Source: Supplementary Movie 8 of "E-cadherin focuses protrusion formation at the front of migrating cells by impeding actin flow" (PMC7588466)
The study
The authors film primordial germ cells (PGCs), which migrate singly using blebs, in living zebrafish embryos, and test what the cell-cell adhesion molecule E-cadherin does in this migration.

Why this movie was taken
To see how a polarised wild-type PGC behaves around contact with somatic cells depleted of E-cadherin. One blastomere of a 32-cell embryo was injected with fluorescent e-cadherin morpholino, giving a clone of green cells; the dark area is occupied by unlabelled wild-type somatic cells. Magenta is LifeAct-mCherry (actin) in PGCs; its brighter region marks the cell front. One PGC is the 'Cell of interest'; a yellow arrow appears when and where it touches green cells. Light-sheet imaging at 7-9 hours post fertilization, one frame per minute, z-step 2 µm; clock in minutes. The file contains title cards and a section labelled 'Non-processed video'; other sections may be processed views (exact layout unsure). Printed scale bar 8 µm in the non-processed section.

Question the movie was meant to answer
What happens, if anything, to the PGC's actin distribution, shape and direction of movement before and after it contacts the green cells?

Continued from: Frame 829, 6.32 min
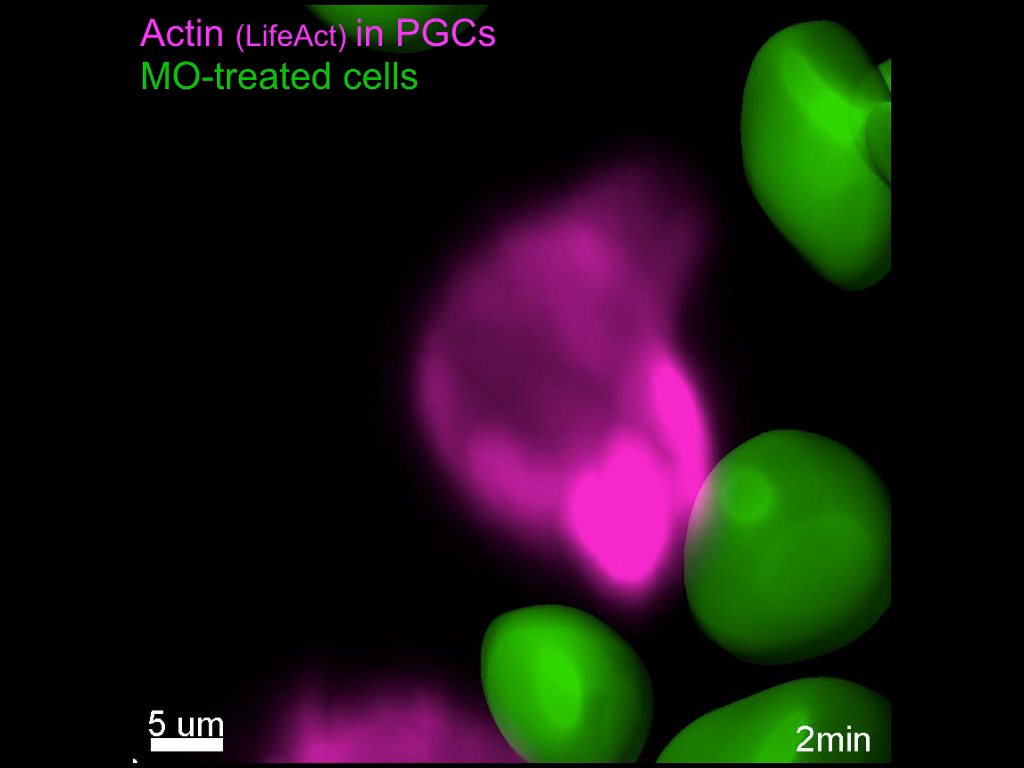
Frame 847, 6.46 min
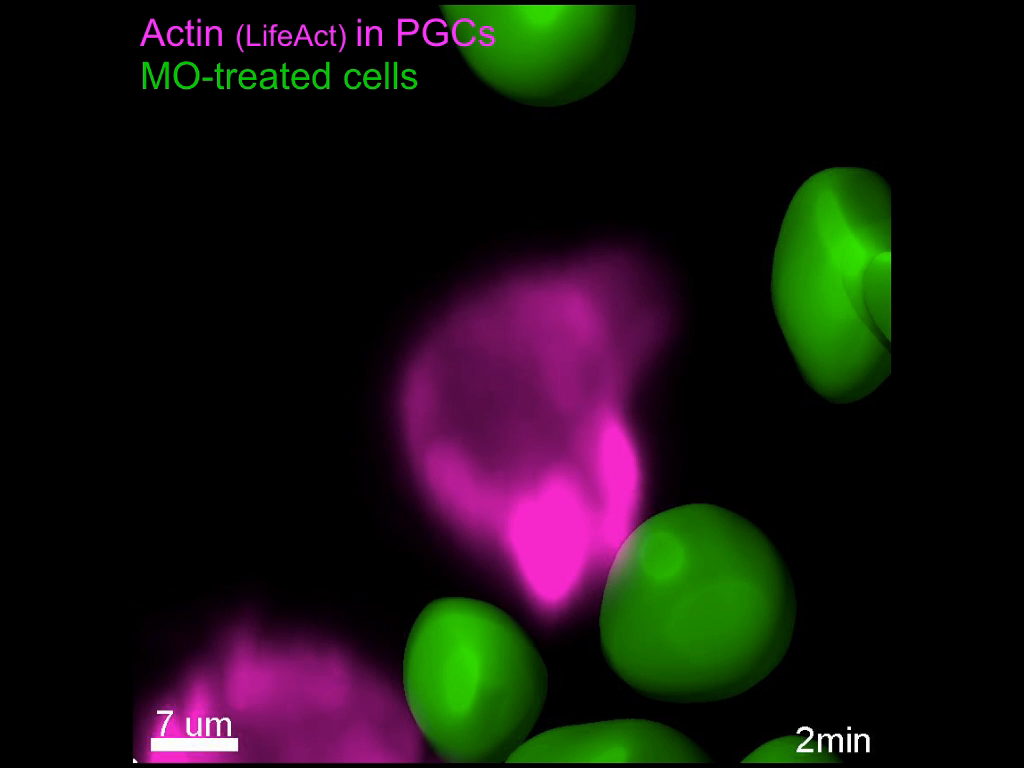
The PGC again shows no biological change. The movie's clock stays at 2 min, and as the view withdraws and turns slightly the body remains about 19-20 µm wide and the tip mass about 6.5-7 µm by the changing scale bar. The flank actin strip still meets the E-cadherin-depleted cell while the tip mass stays about 1 µm clear of it, so the contact geometry I described holds, but nothing here tests whether that contact alters polarity.

The wider view adds some context. The second depleted cell, about 3 µm beyond the tip, also overlaps the edge of the neighbouring PGC, so it lies roughly between the two germ cells and may be a poor adhesive partner for both. That overlap could still come from depth. The neighbouring PGC has a ragged, moderately actin-rich margin on its side toward this gap, possibly small cortical protrusions, though a still view cannot show whether they are extending.

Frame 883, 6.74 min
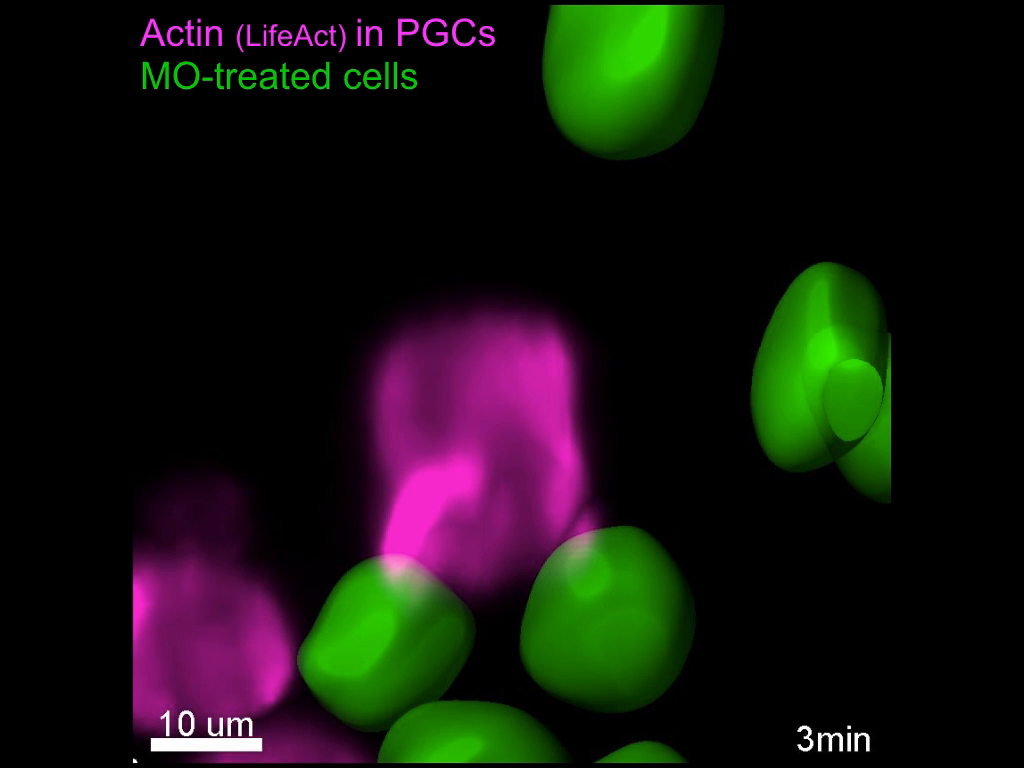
The PGC remodels its front without reversing polarity as the movie's clock moves from 2 to 3 min. The compact actin mass at the tip disperses. A bright band now runs about 10 µm from the border with the second E-cadherin-depleted cell into the body. The flank strip beside the first depleted cell shrinks to a thin, dimmer rim, with a small patch left at that contact.

A broad, actin-poor lobe now lies between the two depleted cells, where the front had been a narrow point. This is probably bleb-like inflation, with the band as cortex left beside it, though one step per minute cannot show that sequence. The lobe barely passes the old tip, while the dim rear remnant disappears, so contents are probably redistributed with little advance.

The rear half also brightens modestly, consistent with weakening polarity, but ordinary front remodelling explains it equally well. The neighbouring PGC's near edge withdraws about 5 µm as the second depleted cell broadens toward it.

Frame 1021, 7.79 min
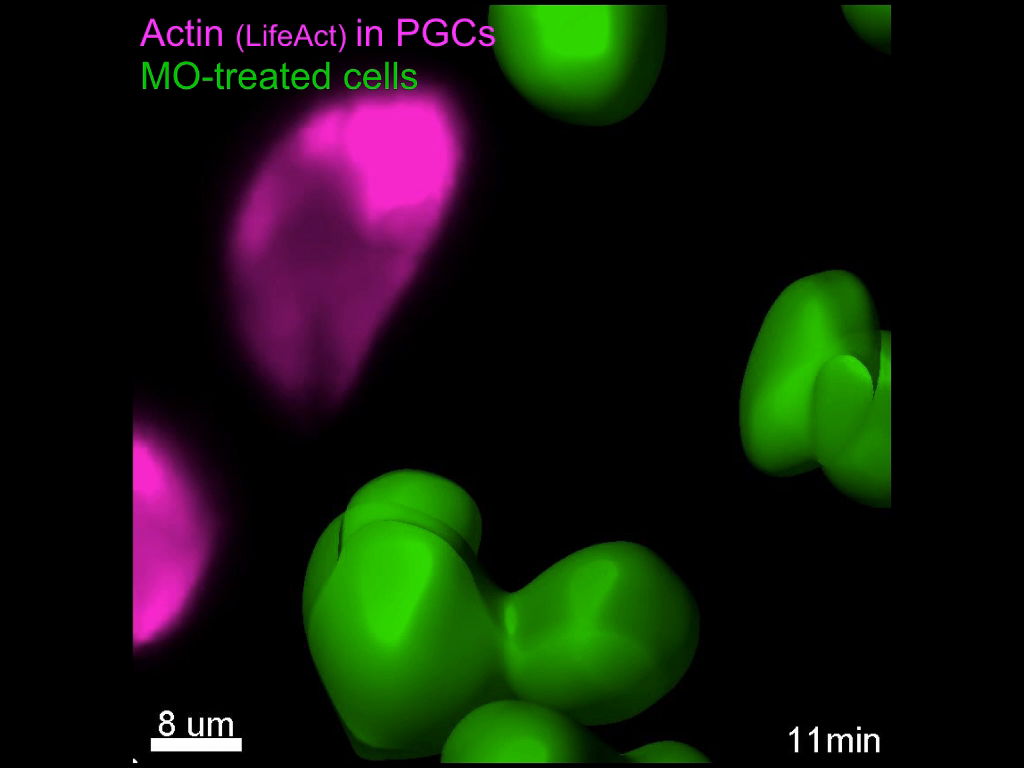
The PGC has now reversed polarity, lost its contact with the depleted cells and moved away. By 4 min on the movie's clock it has rounded up and its actin already lies on the side away from the clone, so the polarity that was weakening at 3 min flips within about a minute. At 5 min that actin forms two patches, at 6 min a dim, bleb-like lobe bulges from the flank, and at 7 min another lies beyond the actin at the new front, suggesting a brief, poorly polarised phase.

By 8 min one broad actin cap marks a new front at the former rear, while the new rear still meets the second depleted cell. Repolarisation therefore precedes detachment, which begins at 9 min, when a gap of about 1 µm opens, and reaches about 8 µm by 11 min. The cap breaks up at 9-10 min and re-forms by 11 min, although the cell keeps moving and gains about 12 µm in three minutes while its rear tapers.

The depleted cells change too. The second one enlarges and its drawn surface joins the first by 5 min, and a small lobe appears above it as the PGC leaves. This could be a bleb or another depleted cell rising into view.

Less restrained actin flow or poor traction could have undone the old front, although PGCs elsewhere also alternate between polar and apolar phases (PMC8260996). The new front now faces the depleted cell that its tail bordered at 0 min, about 5 µm away in projection.

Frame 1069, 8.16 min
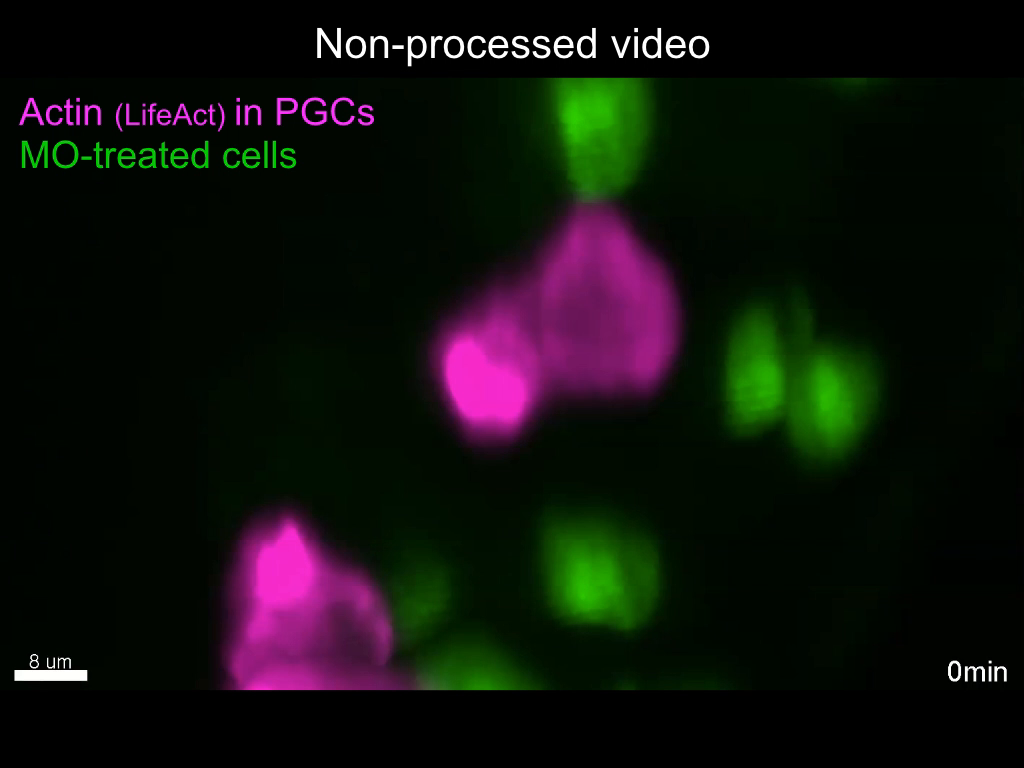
The PGC has not swung back to its starting polarity. The movie's clock has restarted at 0 min, so this is the baseline again, now seen without processing. The raw LifeAct signal still fills a patch about 9-10 µm across in the frontal lobe, while the body has only a faint rim, probably thin cortical actin. The initial polarity is therefore not a product of the rendering. The nearest depleted cell ahead still lies about 9 µm from the front.

The raw view strengthens the case for contact at the rear: the tapering end and a depleted cell meet tip to tip with little overlap, although a projection could still hide a gap in depth. If they do touch, a poor adhesive partner at the rear is compatible with a strong front elsewhere, and contact at the front may matter more.

Depleted cells also vary in brightness, so depth or morpholino dose may differ among them, which the uniform surfaces concealed.

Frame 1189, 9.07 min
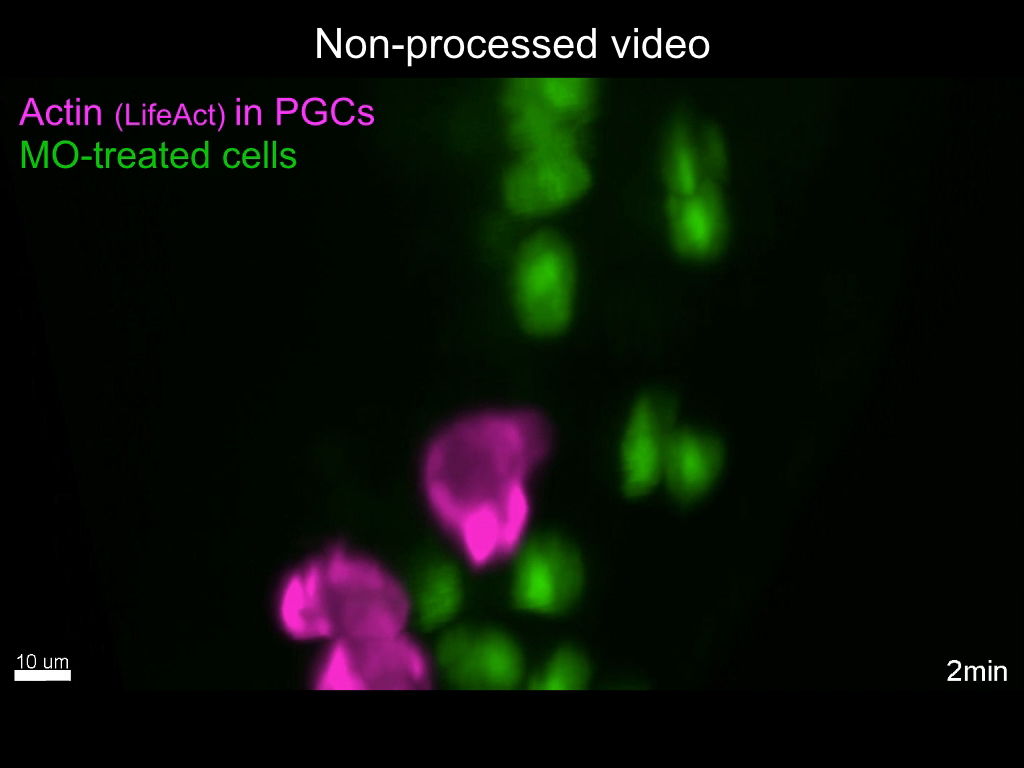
The unprocessed signal confirms that the PGC carries its polarised front up to the E-cadherin-depleted cell, without yet reversing. Its rear first withdraws by about 8 µm from the depleted cell behind it while the frontal LifeAct cap disperses to a small focus. The body then compacts forward and actin gathers again into a pointed tip mass and a flank strip, leaving a small dim rear lobe. Most depleted cells hardly shift relative to one another, so the PGC migrates rather than being carried. The strip ends next to the depleted cell, consistent with contact through flank cortex. The second depleted cell is the exception: its signal about doubles in area, so it is probably rising into view just ahead of the tip as the PGC arrives.

The neighbouring PGC's actin swings roughly a quarter-turn, from the side facing the cell of interest to its far side. Its edge already borders the second depleted cell at 0 min and continues to do so, so no new contact accompanies the swing. PGCs may therefore also reorient for other reasons.

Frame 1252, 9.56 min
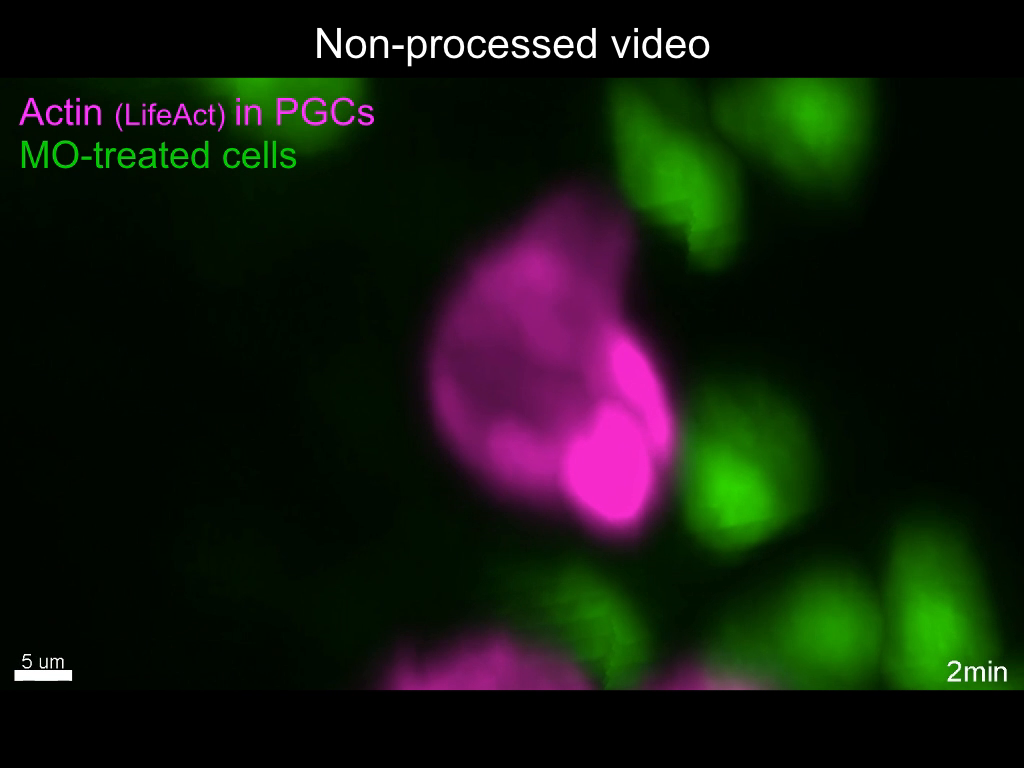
The PGC does not remodel here: the movie's clock stays at 2 min, and the cell and depleted cells only turn together and enlarge. The raw signal does, however, test what the rendering suggested about the front. The tip mass, about 7 by 10 µm, is separated by a dim seam from the flank strip, and a weaker patch lies on the opposite flank, so the separate actin domains are not surface artefacts. A darker, rounded interior about 9 µm across is probably the nucleus and surrounding cytoplasm, with little F-actin.

The contact itself looks less certain. The strip and the E-cadherin-depleted cell face each other across roughly 1 µm of weak signal, without the overlap drawn by the computed surface, so I withdraw my reading that the strip partly underlies that cell. Their membranes may still touch, since neither is labelled and blur hides so small a gap.

The rear again nears the depleted pair only because the view has turned; it was over 10 µm away in the previous angle.

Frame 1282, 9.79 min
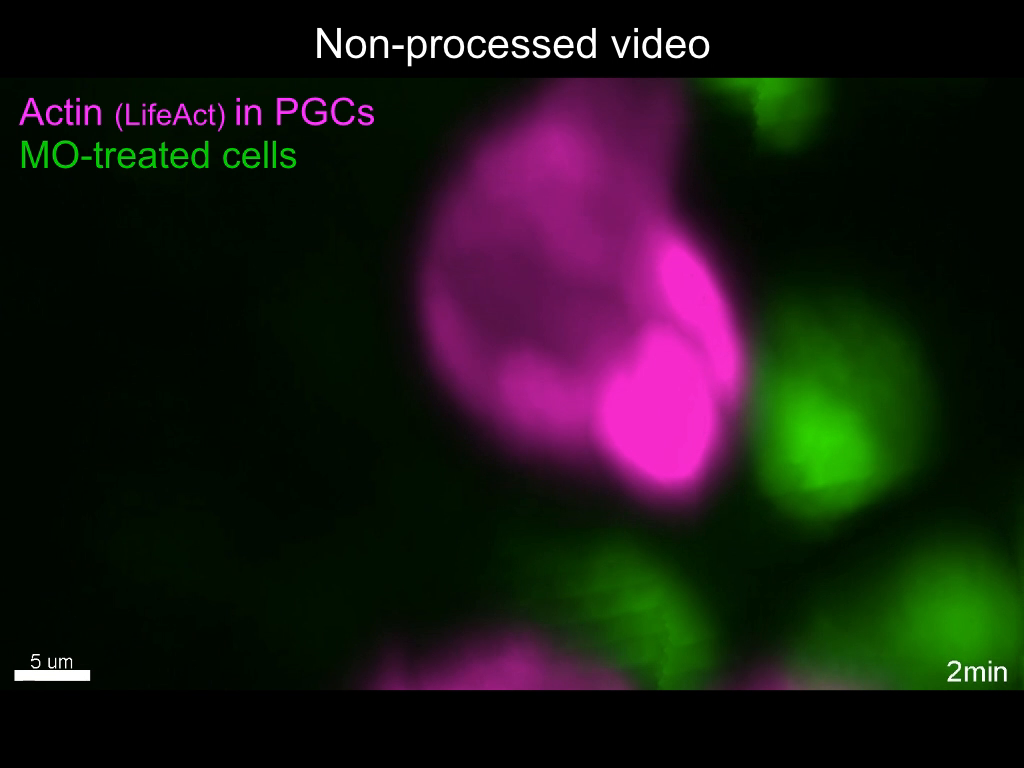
The PGC does not remodel: the movie's clock stays at 2 min, and its parts enlarge only as much as the scale bar does, leaving the tip mass nearly 8 µm wide and the flank strip about 11 µm long. Polarity and direction therefore cannot be judged from this interval.

The closer view helps with the contact. The lower end of the flank strip comes nearest the E-cadherin-depleted cell, about 1 µm away, and faint signal from both cells meets in that gap. The tip mass stays nearly 3 µm from the same cell and about 4 µm from the second one beyond it. If the membranes touch, they probably do so along the flank cortex, leaving the tip free to engage unlabelled, E-cadherin-expressing neighbours.

The depleted cell's morpholino signal is concentrated in one part, probably its nucleus or thickest region, and fades gradually elsewhere, so its true boundary may reach further toward the PGC than the bright area suggests.

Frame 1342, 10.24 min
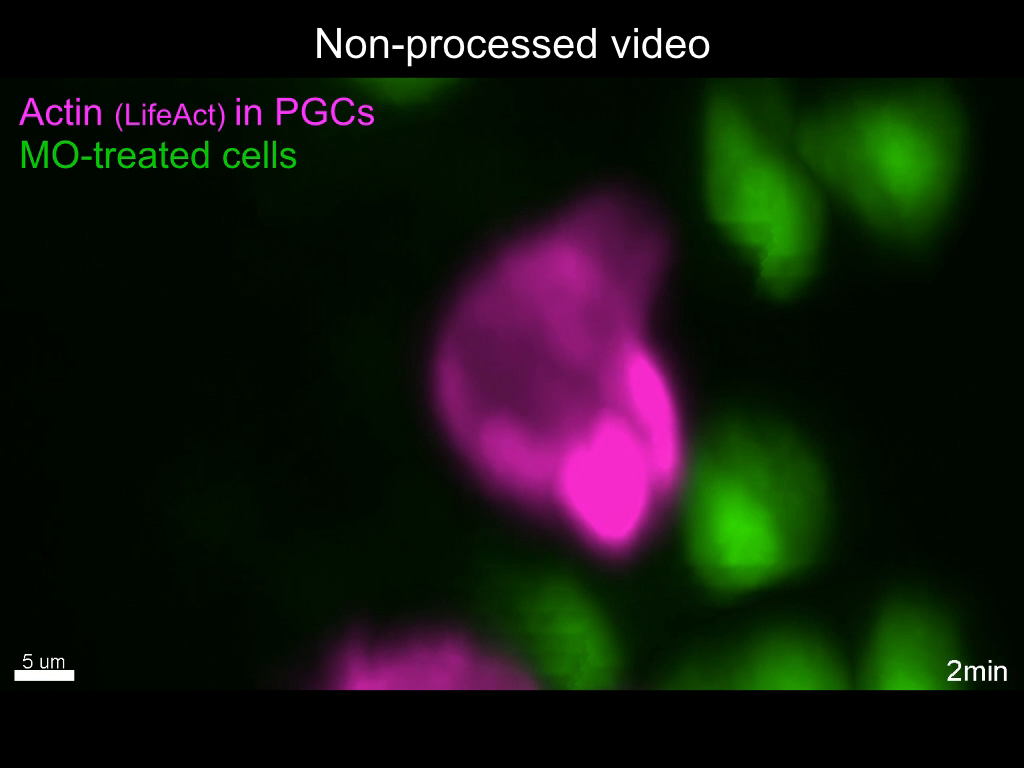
The PGC does not remodel: the movie's clock stays at 2 min, and as the view withdraws the body remains about 21 µm wide and the tip mass about 7.6 µm by the shrinking scale bar. The flank strip still lies roughly 1 µm from the E-cadherin-depleted cell, so the likely flank contact holds but its effect on polarity is not tested here.

The whole rear is visible again. It forms a dim lobe about 7 µm wide, without a strong LifeAct cap, so the raw signal confirms that the front still holds most of the bright actin. The lobe is probably a rear that has not finished retracting. It stands about 3 µm clear of the depleted pair in this projection, with no sign of attachment to them.

The neighbouring PGC keeps an uneven, moderately actin-rich margin toward the gap in the raw signal, so that raggedness is not a surface artefact.

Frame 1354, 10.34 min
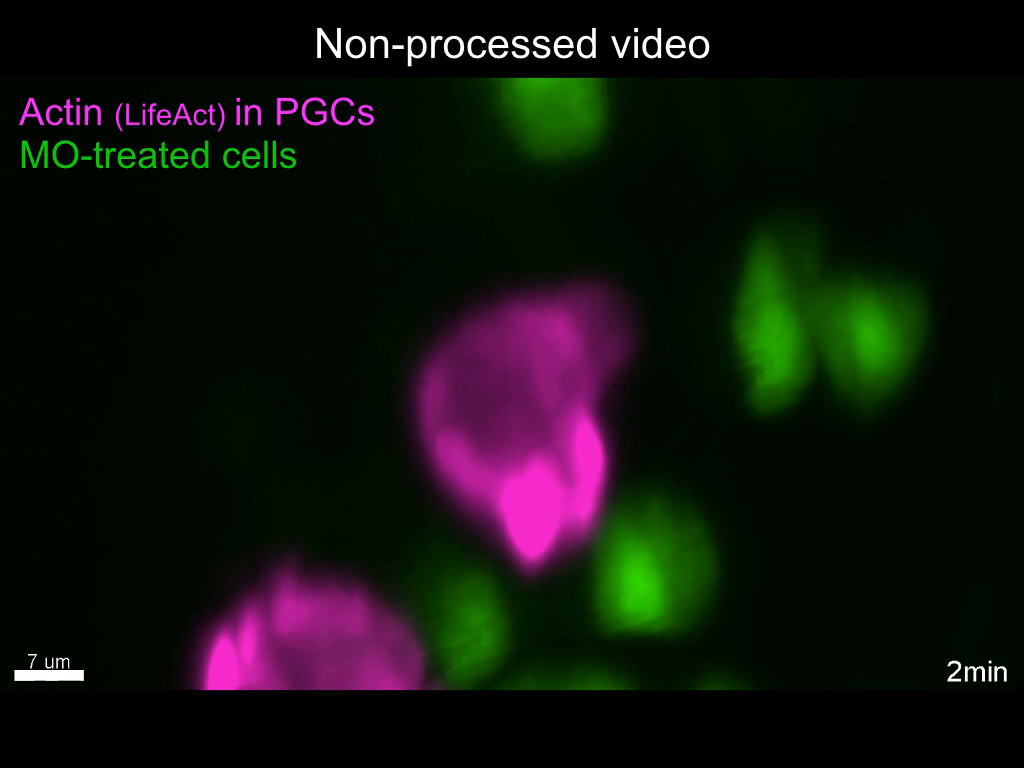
The PGC does not remodel: the movie's clock stays at 2 min, and the cells only turn and shrink together with the view, leaving the body about 20 µm wide and the tip mass about 6.5 µm by the scale bar. The turn settles one point. The dim rear lobe now stands roughly 10 µm from the depleted pair that looked 3 µm away, so those cells are not pulling on the rear. The flank strip still lies within about 1 µm of the E-cadherin-depleted cell, which keeps the flank as the likeliest contact.

The neighbouring PGC comes back into view with its brightest actin on its far side, while its dim side meets the second depleted cell edge to edge. That border was already there at 0 min, before its actin swung round, so it does not date the swing. A prolonged depleted contact could still have contributed, and the apparent border may be overlap in depth.

